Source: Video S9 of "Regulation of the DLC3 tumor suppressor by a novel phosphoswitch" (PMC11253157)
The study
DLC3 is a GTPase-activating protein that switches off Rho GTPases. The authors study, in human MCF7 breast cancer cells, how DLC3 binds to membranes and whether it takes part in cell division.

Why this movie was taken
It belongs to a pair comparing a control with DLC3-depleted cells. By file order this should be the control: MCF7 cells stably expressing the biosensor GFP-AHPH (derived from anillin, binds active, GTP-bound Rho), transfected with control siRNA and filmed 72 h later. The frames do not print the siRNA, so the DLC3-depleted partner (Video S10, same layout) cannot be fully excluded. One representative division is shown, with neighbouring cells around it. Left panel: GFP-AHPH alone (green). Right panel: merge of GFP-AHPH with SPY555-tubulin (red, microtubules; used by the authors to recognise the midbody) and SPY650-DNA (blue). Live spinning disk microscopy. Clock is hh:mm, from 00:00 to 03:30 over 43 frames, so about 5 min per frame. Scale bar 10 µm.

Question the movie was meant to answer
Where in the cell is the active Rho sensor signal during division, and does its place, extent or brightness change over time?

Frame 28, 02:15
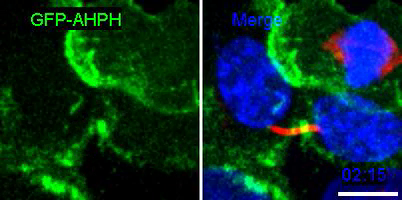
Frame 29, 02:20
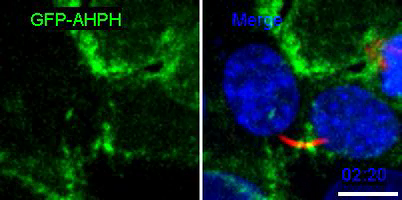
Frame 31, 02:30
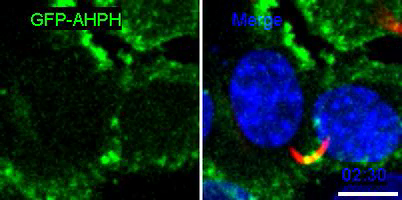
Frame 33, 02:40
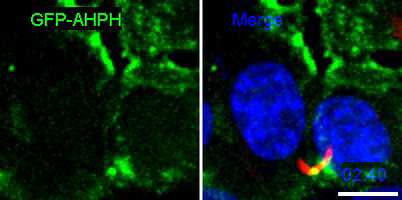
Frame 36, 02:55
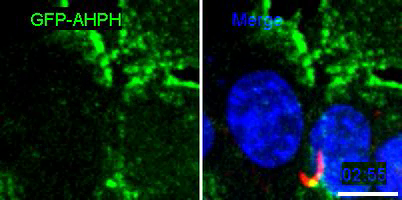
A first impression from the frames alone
The two midbody AHPH foci resolve unequally, and dominance passes from one side of the midbody to the other. Seen: at 02:15-02:20 the focus nearer the adjacent (flattened) daughter is the brighter of the pair, although a boundary strand touches it. From 02:40 the focus nearer the other daughter becomes the compact dominant spot, while its partner weakens and is hard to find by 03:15-03:30. Known: anillin-septin rings can flank the midbody, and abscission often starts on one side. Inference: one flanking ring may be taken apart earlier, so sensor asymmetry might mark the future first cut site. Alternatives: a contact strand supplied the early brightness, one limb left the focal plane, or the spot sits at a cell vertex.

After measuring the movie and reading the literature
Two midbody Rho spots become unequal late
In one dividing human cell (1 of 1 control movies that could be measured), two spots of an active-Rho sensor sit on the bridge between the daughters and end up unequal; when the lead changes sides depends on how light from a crossing cell contact is treated, and a link to the final cut could not be tested.

The main claim, that the fading spot predicts the side of the cut, could not be tested: no cut was recognised in either long movie, and there is no membrane marker, ring marker or z-stack. What follows concerns one bridge in one control movie.

After division, daughters stay joined for hours by a thin bridge full of microtubules. Anillin and septins organise sites on either side of its centre, and the cut is made on one side (PMC3909275; review PMC8600141). The first reader saw two spots of an anillin-derived Rho sensor on such a bridge and proposed that brightness passes from one to the other.

Two spots are there. Along the tubulin bridge I find paired green peaks in 32 of 34 frames, about 1.7 µm apart late, on either side of the middle at 02:15-02:40. In raw brightness the right spot leads at 02:15-02:25, the two tie at 02:30-02:40, and the left leads in 10 of 10 frames from 02:45, clearly from 02:50. The right spot does not disappear.

When the lead changes is uncertain. At 02:15-02:20 a cell boundary runs through the right spot and adds light. With light beside the bridge subtracted, the left leads in 16 of 16 frames from 02:15. But the same subtraction gives the right spot the lead in 14 of 16 earlier frames, so a change of sides survives; it is not simply made by the contact. Those earlier frames are partly spoiled by a bright neighbour contact beside the left spot.

The late weakening on the right is fairly credible, because tubulin there is still strong to about 03:15. However, the right limb is bent, narrows and finally dims, so depth is not excluded, and the left spot is display-saturated.

The DLC3-depleted partner, S10, also has two peaks. Raw values favour one side in 8 of its last 13 frames, subtracted values in 13 of 13, with puncta disturbing the other side. There is no clear hand-over. The three actin movies cannot test it.

The paper pools the midbody region and plots area to 40 min; in what I read it does not report the late spots. Flanking anillin sites, their loss before ESCRT-III acts and one-sided cutting are known. Anillin's PH domain binds septins and PI(4,5)P2, so these spots need not report Rho alone.

Conclusion: a modest, probably real late inequality in one bridge, of a known kind. Its cause and meaning are untested.

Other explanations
(a) Focus or tilt of the right limb as the main cause of late R weakening, about 20%. For: tubulin width of the right third falls 1.17 to 1.00 µm over f30-40, the left third is 1.12-1.42 µm, and tubulin at R drops to 159 in f43. Against: tubulin at R is at least 222 in f35-40 when green has already dropped.

(b) L is the stem body or a vertex spot and R only membrane crossing the bridge, about 15%. For: L is round, R elongated and continuous with the boundary in f33-43; the pair is off-centre late. Against: the pair is on both sides of the middle in f28-33, and a pair at 1.3-3.0 µm spacing is found from 00:45.

(c) Ordered dismantling of one ring that marks the cut side, about 7%. For: sustained L>R; R-to-L change also after subtraction; tubulin lower at R in f43. Against: no scission seen, mixed S10, lead also swapped earlier (f14, f20).

(d) Bleaching, display scaling, other, about 3%: cannot easily change a within-frame ratio, though saturation compresses it.

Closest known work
Nearest opened: PMC3909275 (Renshaw 2014). HeLa GFP-anillin goes through collar, three rings (stem body plus two constriction sites) and dissipation; CHMP4B enters as anillin leaves; the cut is to one side. Same: sites on the bridge and late loss. Left as new: only a per-side time course of AHPH in one MCF7 bridge; the passages read do not compare sides over time.
PMC8600141 (review, opened): septin double rings direct anillin to flanking rings, disappear as ESCRT-III arrives, and one secondary ingression site becomes the abscission site.
PMC10341793 (Sept2, opened): double ring, then central Sept2; no side hand-over in the passages read.
PMC6620605 (Karasmanis 2019): tried, not available.
PMC12013513: abstract only; unilateral furrowing in worm zygotes, a different stage.

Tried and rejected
Peak height alone: insufficient, as contact light adds to R at 02:15-02:20. Flank subtraction alone: unsafe, as it over-subtracts beside strands and puncta (left flank f18-25 here; L in S10), so both are given. My earlier wording that the switch is mainly a contact artefact: withdrawn, since a R-to-L change survives subtraction. My earlier wording that S10 only flips: narrowed, since subtraction gives 13 of 13 for R in f31-43. Misaligned panels: rejected (r=0.998 at 202 px shift). Global bleaching: rejected for f30-43 (median green 16-21). Repeated frames: none (frame differences 7-20). Gross focus loss: nuclear sharpness proxy 0.098-0.121 in f28-43 with a mild late decline; local tilt not excluded. Cut side: no scission recognised here or in S10.

